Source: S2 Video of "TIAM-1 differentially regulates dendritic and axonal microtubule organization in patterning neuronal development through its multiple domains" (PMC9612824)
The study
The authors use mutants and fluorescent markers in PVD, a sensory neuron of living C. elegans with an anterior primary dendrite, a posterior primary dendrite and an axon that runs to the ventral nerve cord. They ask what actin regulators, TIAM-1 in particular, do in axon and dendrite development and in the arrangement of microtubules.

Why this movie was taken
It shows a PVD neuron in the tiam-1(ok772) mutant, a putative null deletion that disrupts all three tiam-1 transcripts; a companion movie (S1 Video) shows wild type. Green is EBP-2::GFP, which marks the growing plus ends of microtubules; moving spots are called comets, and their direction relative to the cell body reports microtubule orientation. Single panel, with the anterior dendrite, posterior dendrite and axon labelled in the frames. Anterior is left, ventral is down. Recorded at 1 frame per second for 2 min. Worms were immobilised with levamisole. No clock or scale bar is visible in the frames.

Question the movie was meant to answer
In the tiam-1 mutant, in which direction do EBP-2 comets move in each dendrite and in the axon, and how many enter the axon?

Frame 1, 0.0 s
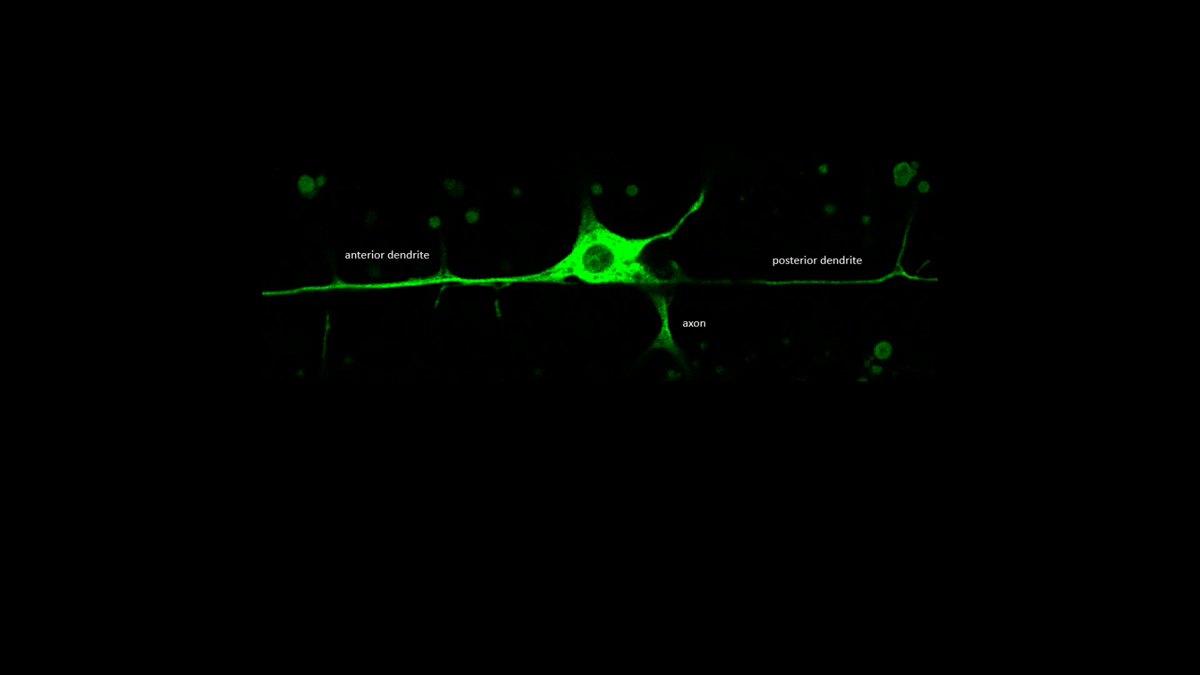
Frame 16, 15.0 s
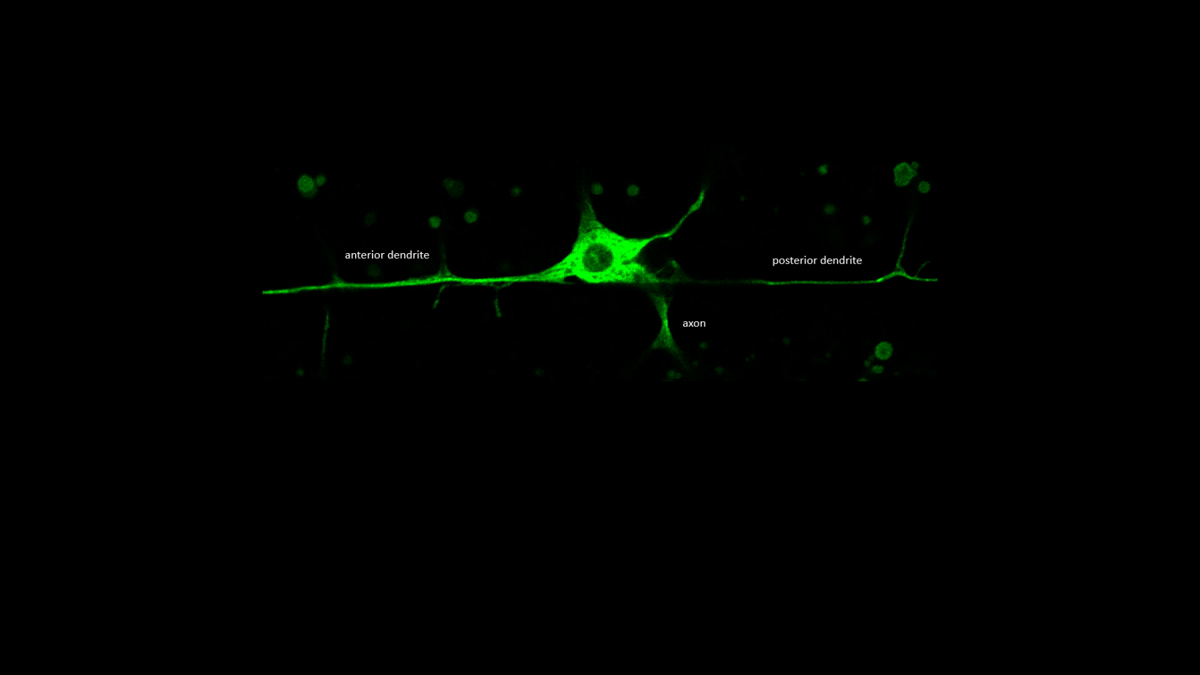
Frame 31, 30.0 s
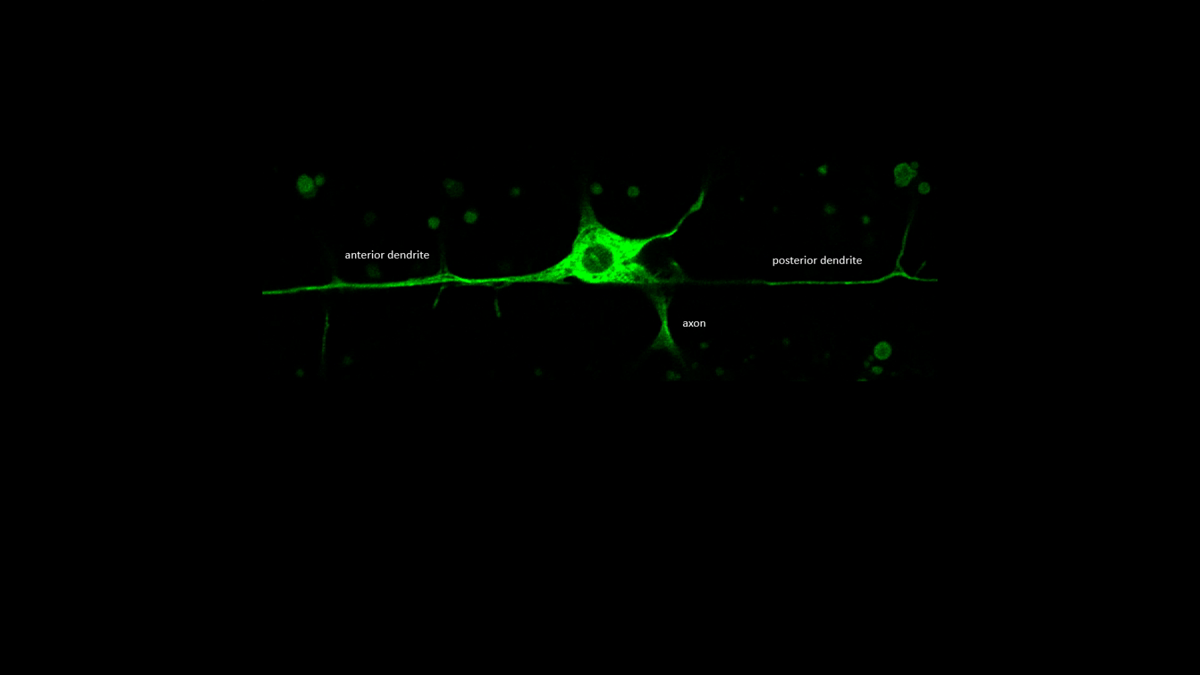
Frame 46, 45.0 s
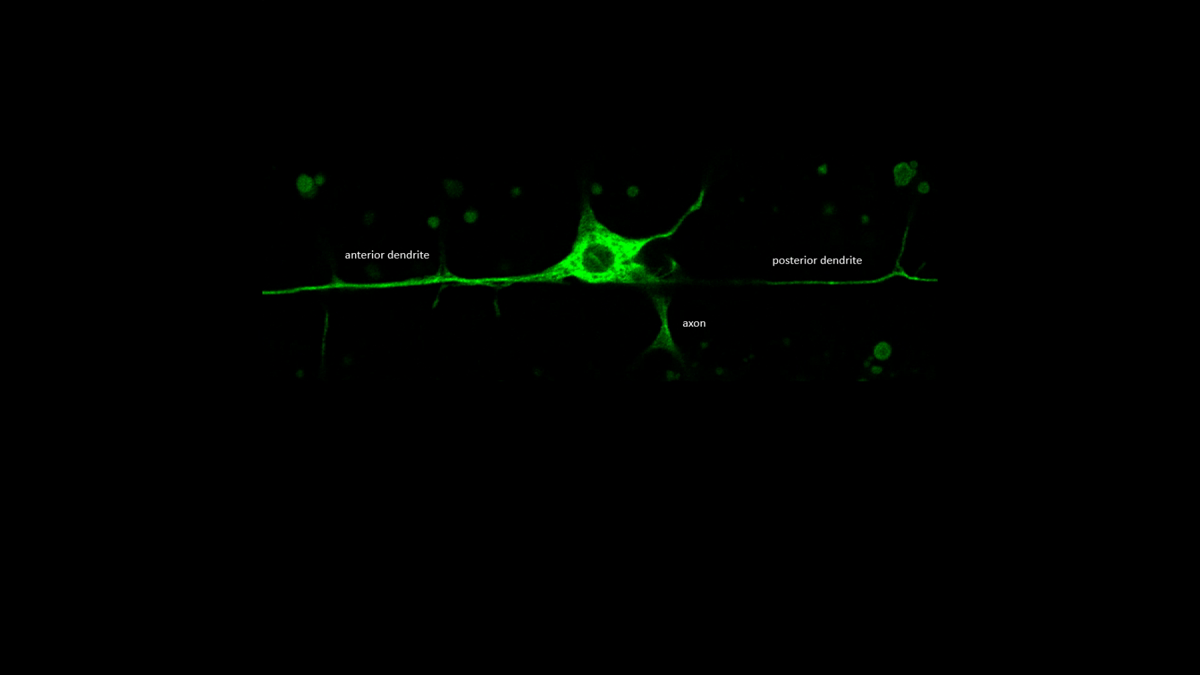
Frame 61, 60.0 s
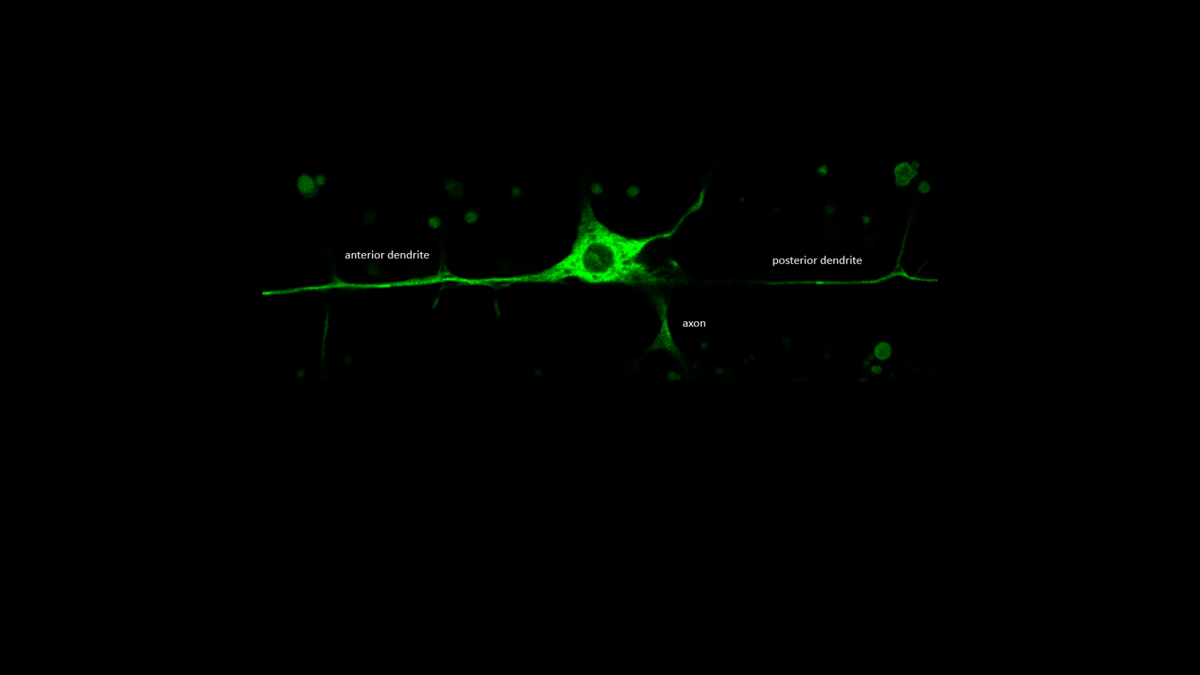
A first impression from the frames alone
Soma-directed plus ends recur throughout the movie in the posterior primary dendrite. At least six EBP-2 comets move toward the soma, several of them traced past or from the branch point, so many microtubules here are minus-end-out. Other work finds plus-end-out in wild-type posterior dendrite. The events span the whole two minutes, so this looks like a standing arrangement and not one stray microtubule. An actin regulator affecting polarity in one dendrite while the anterior dendrite stays mostly normal would be informative, but one neuron cannot assign the cause to tiam-1 loss.

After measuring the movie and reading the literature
Microtubules grow backwards in the mutant posterior dendrite
In this tiam-1 mutant neuron, all eight microtubule tips clearly seen growing in the bright part of the rear dendrite head toward the cell body, the opposite of the one wild-type neuron filmed, and this is the result the paper itself reports and counts.

Two limits first. Rescue of comet direction by TIAM-1 cannot be tested here, and I found no EBP-2 rescue strain in the paper's strain table. The dim stretch next to the soma cannot be scored: of 14 comets injected there at full local brightness, at most one was found.

The wild-type PVD neuron orients its microtubules by compartment. Plus ends face the soma in the anterior dendrite, and face away in the posterior dendrite and axon. The first reader saw comets moving the wrong way in the posterior dendrite of a tiam-1(ok772) mutant, and asked whether this is a standing arrangement.

In the bright distal stretch it is. Eight of eight traced comets run toward the soma, spread from frame 3 to frame 117. One starts near the branch point and is followed for 47 s. In the one wild-type movie, nine of nine traced comets run outward by eye, one too short to measure. A direction index that needs no hand tracing gives -0.63 in the mutant and +0.60 in the wild type. An automatic detector finds 8 inward and no outward events in the mutant, and 7 outward and no inward in the wild type, with none in shuffled mutant frames. It would have found bright outward comets, 14 of 14, but would miss most faint ones. Drift is negligible, and the anterior dendrite behaves as expected in both neurons.

Some results went against a simple reading. A looser detector gave 7 outward as well as 19 inward events, but also many in shuffled frames. Near the soma I saw two outward comets by eye, yet flicker in the first frames makes hits there in both directions. I therefore withdraw my earlier suggestion of mixed proximal polarity, and I do not support the first reader's extension of the finding into that stretch. A slower speed of the reversed comets also failed automatic measurement.

This is the source paper's own result. The Results cite this very movie for the reversal; Fig 3E draws it and Fig 3I counts it in ten animals per genotype, at roughly 72% against 5%. The reviewer response repeats it. Figs 5 and 6 add cytoskeleton and UNC-119 data but no comets. Cause and mechanism stay inferred.

Elsewhere, unc-116 mutants can carry a posterior organising centre, while ptrn-1 and noca mutants spare the posterior dendrite. The reversal is real in this neuron, and already a headline finding.

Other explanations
1. Normal share of soma-directed comets. Against: wild-type distal 0 inward, 7 outward detections and Fig 3I near 5%. Only one wild-type neuron seen. Likelihood 0.03.
2. Drift, frame order, flicker or label artefact. Against: drift 0.2 px or less; shuffled frames give 0 detections at threshold 4; dropping the first 14 frames leaves 7 inward, 0 outward. My first trace followed the label and was corrected. Likelihood 0.01.
3. Moving EBP-2 particles or shrinking ends, not growth. Against: comet shape and speeds from about half to similar to anterior comets. Not excluded for slow, stalling tracks. Likelihood 0.03.
4. Background mutation or delayed development instead of TIAM-1. No EBP-2 rescue or second-allele strain found. Against simple delay: wild-type posterior dendrite is already mainly plus-end-out while growing out (PMC7375809). Likelihood about 0.15.
5. A posterior microtubule organising centre, as reported in unc-116 mutants. Compatible; a possible mechanism, not a competitor for the observation, and untested.

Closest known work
PMC9612824 (source, opened): same movie, same claim, counted in 10 animals per genotype. Nothing in the confirmed finding is left as new.
PMC7375809 (opened by passages): nearest precedent in another gene; unc-116 mutants can carry a posterior-dendrite MTOC, with an EBP-2 kymograph whose figure I did not view; wild type mostly plus-end-out from outgrowth.
PMC9714909 (opened by passages): ptrn-1, noca-1 and noca-2 reverse the anterior dendrite at low penetrance and spare the posterior one. Opposite compartment.
PMC7159925 (opened by passages): unc-119 loss disturbs orientation in the PVD anterior dendrite and occasionally the axon. Different gene and compartment.
PMC6370339 (opened by passages): TIAM-1 shapes PVD dendrites without GEF activity; no EBP-2 polarity in the passages seen.
PMC3591006 (opened, no match for PVD): kinesin-1 and dendrite polarity, from its abstract.

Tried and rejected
Slower growth of reversed comets: hand tracks gave about 1.6 px/s against about 3.2 px/s in the same cell's anterior dendrite, but slow tails were treated unequally; the automatic detector gave 2.0 against 2.25, P = 0.36, and against 3.0 in wild-type posterior, P = 0.02. Not claimed.
First automatic pass on the whole mutant posterior dendrite: 19 inward, 7 outward, with 7-13 detections in shuffled frames; wild type 12 outward, 7 inward with 3-7 in shuffles. Too noisy at threshold 2.5. It also listed inward hits in the dim stretch at frames 5-12 (scores up to 5.4) that my first report left out; they fall in the flickering frames and do not survive a check.
Mixed or graded proximal polarity: withdrawn as a finding, no power.
Inward candidate at frames 83-87: Z 2.0, not accepted. First kymograph followed the text label, discarded.

